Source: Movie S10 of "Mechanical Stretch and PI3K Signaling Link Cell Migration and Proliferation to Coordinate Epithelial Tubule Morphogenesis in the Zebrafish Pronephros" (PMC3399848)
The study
The authors film tubule epithelial cells in living, anaesthetised zebrafish larvae and combine this with obstruction, drug treatments and a computer model to ask how fluid flow, cell movement, cell stretch and cell division are related as the nephron takes shape. Earlier work from the group linked fluid flow in the tubule lumen to collective movement of the tubule cells.

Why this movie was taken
To observe tubule cells in vivo when flow is interrupted. The fish is the ET33d10 transgenic line, in which GFP (green) marks the proximal tubule. Two tubules of one larva are in view, head to the left; one is transiently obstructed for part of the recording (a spontaneous event) and the other serves as comparison. In the related figure the obstructed tubule is the upper one. Each frame is a flattened confocal stack, 20 min apart, 28 frames, between 3.5 and 4 days post-fertilisation. No clock or scale bar is visible in the first and last frames.

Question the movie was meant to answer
How do the cells of each tubule move over time, and does their movement differ between the two tubules or change during the recording?

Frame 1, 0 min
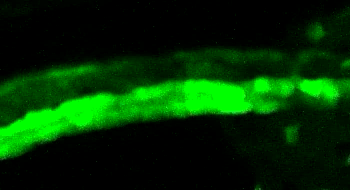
The two pronephric tubules are single-layered epithelial tubes that carry glomerular filtrate from the head end toward the cloaca, driven by filtration pressure and beating cilia, while their proximal cells recover solutes. In earlier work, these cells also crawled collectively toward the glomerulus, against the flow, keeping their junctions intact. That migration packs the proximal segment into convolutions, and it depended on luminal flow. The spontaneous blockage therefore asks whether cells in one tubule stop when flow stops and resume when it returns, while the other tubule in the same larva serves as a control.

The upper tubule already looks distended: GFP is faint across its broad middle and stronger along its outer margin, as expected when a thin wall surrounds a swollen, fluid-filled lumen. Trapped fluid probably stretches its cells, leaving less GFP-bearing cytoplasm along each line of sight, although weaker expression or greater depth could also dim it. The lower tubule is compact and bright, consistent with an undilated tube of taller cells. Its GFP level varies among cells or groups of cells, and the brightest stretches, together with the separate bright patches toward the tail, give landmarks for following movement. A single frame shows neither flow nor migration, so obstruction is inferred here from shape.

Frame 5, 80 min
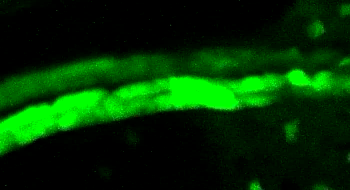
Over these 80 minutes the obstructed upper tubule's cells moved backward, toward the tail, while their neighbours migrated headward. The upper tubule's bright outer margin and its middle patch shifted tailward by nearly the same distance, so a long stretch of wall moved together rather than simply stretching. Most of the shift came after 20 min and before the tube narrowed, so recoil on emptying did not start it. Trapped fluid may push the wall, or cells packed toward the head may push back once flow no longer guides them. A mechanically obstructed tubule in the same study also moves backward for a while.

Between 60 and 80 min the tube probably emptied: it narrowed by about a quarter to a third, brightened across its width and drew away from its neighbour. The GFP signal summed across the tube hardly changed in that step, as expected if the wall recoiled and the same cytoplasm became thicker. Flow itself remains unseen.

The lower tubule's cells advanced steadily in the same order, covering about three quarters of the distance the upper tubule lost. GFP-positive cells outside the tubules stayed put, so neither movement is drift of the fish.

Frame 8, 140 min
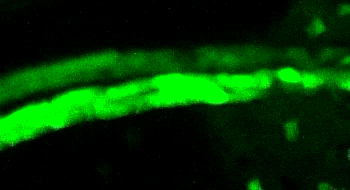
The upper tubule's cells have not resumed headward migration in the hour since it collapsed. Its middle and tailward landmarks kept sliding tailward, but more slowly, covering about half to three quarters of the lower tubule's headward distance, while the end of the brighter forward stretch hardly moved. The tube stayed narrow rather than refilling, which supports release of trapped fluid. Because the backward movement outlasted the swelling, pressure alone probably does not drive it. Crowded cells spreading back until spacing evens out would also slow like this, as they do in the study's model when its flow bias is removed. If flow has returned, the cells may need time to sense it and rebuild polarized protrusions, but a lingering partial blockage would look the same.

The lower tubule's cells kept migrating headward, its bright block and trailing cells advancing roughly half a bright cell's length or more while GFP-positive cells outside the tubules stayed nearly in place. Their order was preserved, as expected of a sheet with intact junctions. Just behind the block, the two bright walls drew closer, perhaps as the lumen narrowed or cells packed together. The neighbours therefore still move in opposite directions, arguing against a whole-larva cause.

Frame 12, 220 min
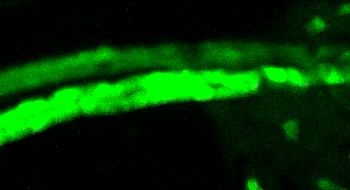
The upper tubule's cells remain nearly stalled more than two hours after the apparent release, although a first headward shift may be starting. The patch and dark gap farther tailward barely moved, ending the earlier tailward slide. Only the tailward end of its brighter forward stretch edged slightly headward after about 180 min. Because landmarks behind it did not follow, this could be the front of a restarting movement or just local reshaping of the wall. The tube stayed narrow, so no renewed swelling suggests a second blockage, but whether flow has returned is unknown. Slow recovery of flow sensing or cell polarity is one possible reason for the delay.

The lower tubule's cells kept migrating headward at an almost constant pace. Its bright block, the cells ahead of it and those trailing behind advanced by similar amounts in the same order, while GFP-positive cells outside barely moved. Such even spacing suggests coordinated crawling of a connected epithelium rather than local stretching.

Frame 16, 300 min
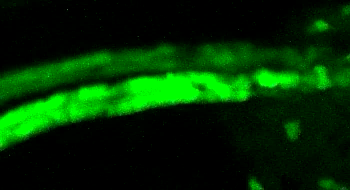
The upper tubule's cells have begun to creep headward, more than three hours after the apparent release. The tailward end of the brighter forward stretch, the middle patch and the faint cells behind it all shifted the same way. The middle patch, still stationary at 240 min, gained about a third as much ground as the lower tubule's cells. The shift is small, but GFP-positive cells outside moved slightly tailward, so larval drift cannot explain it. A brief change in imaged depth or tilt dimmed those outside cells around 240-280 min and makes the exact start uncertain. The faint cells farther tailward moved at least as far as the forward ones, so the movement does not simply spread from the head. The tube neither refilled nor swelled. Flow may be returning slowly, or cells may be rebuilding their polarity; the frames cannot separate these.

The lower tubule's cells kept migrating headward as a connected sheet. The bright block, the cells ahead of it and the separate bright cells behind all advanced in the same order. The bulging cells ahead of the block became smoother in outline, and a darker line now separates the walls there, perhaps the lumen, though slight depth changes could contribute to this and to their dimming.

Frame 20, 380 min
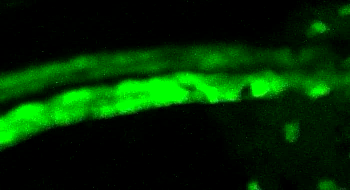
The upper tubule's cells have moved from a slow creep to clear headward migration. The tailward end of the brighter forward stretch, the patch behind it and faint cells farther tailward all shifted headward. They advanced more than the GFP-positive cells outside, with larger shifts toward the front, so whole-fish drift does not explain it. This confirms that the small advance by 300 min was the start. The dark gap also filled in as the tube stayed narrow. Restored flow sensing and rebuilt cell polarity could explain the hours-long delay after release, but the frames show neither.

The lower tubule's cells kept moving headward in order, at a pace the neighbouring tubule now roughly equals. In both tubules the more forward cells moved somewhat faster, so the gradient is not peculiar to the recovering side. The separate bright cells also shifted toward the tube's outer margin, one changing from a bar across the tube to a compact shape, perhaps through wall rearrangement or slight rolling of the tube. The dark spot ahead of them enlarged; it may be a GFP-poor cell or exposed lumen.

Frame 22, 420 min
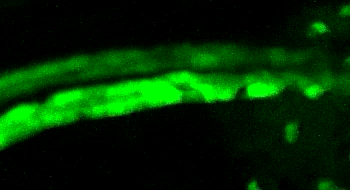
The upper tubule's cells have sustained their headward migration, so the recovery is now convincing. The patch in its middle, the tailward end of the brighter forward stretch and the faint cells farther back all moved headward, while GFP-positive cells outside stayed essentially still. Their advance matches that of the lower tubule, and the middle of the tube moved at least as far as the forward stretch. The tube is still narrow, with no sign of renewed distension. This fits restored flow again guiding a polarized epithelium, although flow itself is not visible and pulling by cells nearer the head could contribute.

The lower tubule's cells kept moving headward in the same order. The separate bright cell behind the block now looks longer along the tube: its tailward end extended back while its headward end edged forward. It may be stretching as the sheet moves, or overlapping a bright neighbour. The dark spot ahead of it opened onto the outer margin, which favours a GFP-poor cell or gap in labelled wall over exposed lumen.

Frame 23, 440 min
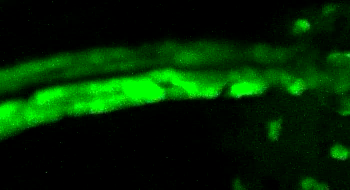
Most of this interval's apparent headward jump is movement of the whole larva, not faster cell migration. The landmarks in both tubules and the GFP-positive cells outside them shifted headward together by almost the same distance, and more outside cells came into view from the tail side. Epithelial crawling would have carried the tubule cells past those outside cells, as it did earlier. Once the shared shift is discounted, any advance in either tubule is too small to read over one 20-minute step. The restart in the upper tubule is therefore neither strengthened nor weakened here.

Both epithelia otherwise kept their organization. The lower tubule's bright block and separate cells stayed in order with similar spacing, as expected of cells held together by intact junctions. The dark spot there has become a narrower, slanted slit, perhaps as neighbouring cells close in or because the larva tilted slightly. The upper tubule stayed narrow, with no sign that fluid is building up again.

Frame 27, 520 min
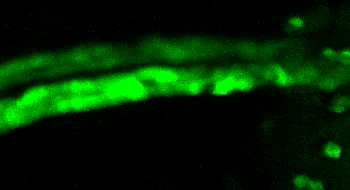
The upper tubule's cells are still migrating headward, so their recovery has lasted. Their advance is uneven: patches in the forward stretch gained about as much ground as the lower tubule's cells, while the middle patch gained clearly less. GFP-positive cells outside also shifted headward, about half of it by 460 min, so part of the movement is the larva's, but both tubules outpaced them. The forward stretch therefore drew away from the middle patch, so the wall between them probably lengthened. Cells nearer the head may be pulling followers through intact junctions. The tube stays narrow, so fluid is probably not building up.

The lower tubule's cells kept their order and steady pace. Behind the block, the slanting bright wall has shortened and now lies along the side facing the other tubule, and the slit ahead of the separate bright cell has widened into a notch. Cells may be rearranging within the wall, or the tube may be rolling slightly. One outside cell faded gradually while others stayed bright, so it probably left the imaged depth rather than bleaching.

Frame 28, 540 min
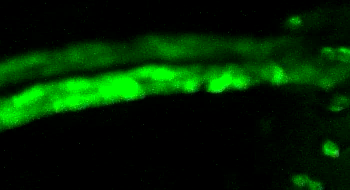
In this last interval, the upper tubule's cells keep migrating headward at close to the lower tubule's pace, so their restart holds to the end of the recording. The upper middle patch, which lagged at 520 min, now advances about as far as the bright cells beside it. That weakens the idea of a lasting front-to-back gradient, although one 20-minute step on a blurred landmark is limited evidence. GFP-positive cells outside also edged headward, but only about a third as far, so larval drift does not account for the advance.

The lower tubule's cells kept their order, and the notch between the separate bright cells travelled with them, as expected of a feature of the wall.

Over the recording, one tubule migrated steadily while its neighbour slid tailward, stalled, then recovered hours after deflating. This fits local, flow-dependent migration, with the delay perhaps reflecting slow return of flow or polarity. Flow was never visible, so pressure or stretch could also contribute.

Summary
The pronephric tubules are epithelial tubes carrying filtrate tailward. Earlier work showed that their cells, joined by junctions, migrate collectively toward the glomerulus, against the flow and dependent on it. Here the lower tubule's cells moved headward throughout (0-540 min) in nearly constant order and at a fairly steady pace, passing GFP-positive cells outside.

The upper tubule began wide and faint, as expected of a thin wall around trapped fluid. Its cells moved backward while it was distended, covering slightly more ground tailward by 80 min than the lower tubule's cells covered headward. Between 60 and 80 min the tube narrowed and brightened with little change in total GFP, probably because fluid escaped and the wall recoiled. The backward slide continued more slowly until about 140 min and then nearly stalled. A slow headward creep began between about 240 and 300 min; by 380 min the upper tubule roughly matched the lower one, and it kept going to 540 min. The larva itself shifted headward at 440 min and somewhat afterwards, so later movement must be judged against outside cells. The tube never visibly refilled.

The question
The movement differed between tubules and changed direction in only one. The lower tubule's cells migrated headward steadily; the upper tubule's cells reversed, stalled, then resumed. Frames at 0-140 min show the opposite directions, 140-240 min the stall, and 240-380 min the restart; 420-540 min confirm it after allowing for larval drift. The movie answers the movement question clearly for the lower tubule and in direction and approximate timing for the upper, whose blurred landmarks and a brief depth change around 240-280 min limit precision. It only partly answers why: a local, reversible cause is likely and fits flow dependence, but flow was not imaged, distension changed too, and this is one larva.

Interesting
1. Headward movement began about three to four hours after deflation and took longer to reach the neighbour's pace. Cells may need time to rebuild polarity, or flow may have returned late. That there is a delay of hours is fairly certain; its cause is not. Injecting fluorescent dextran while imaging a protrusion or actin reporter would separate these.

2. The upper tubule did not merely stop; its cells moved backward, mostly before deflation, with the forward margin and middle patch moving together. Trapped fluid might push the wall, or cells packed toward the head might push back once flow no longer biases them. The same study's mechanically obstructed tubule and its model with flow bias switched off also show transient backward movement, so it can occur without these tubules' spontaneous blockage. I am confident of the reversal, but not of its driver. Mosaic labelling of single cells, with controlled blockage and release, would show whether cells crawl, are pushed or change length.

3. In the lower tubule, a dark spot beside the separate bright cells, clear by 380 min, became a slit and then a notch while travelling with them. It could be a GFP-poor cell, a cell leaving the wall, or a change in tube tilt. I am confident it travels, but unsure what it is. A membrane and nuclear label with full-depth stacks would tell.

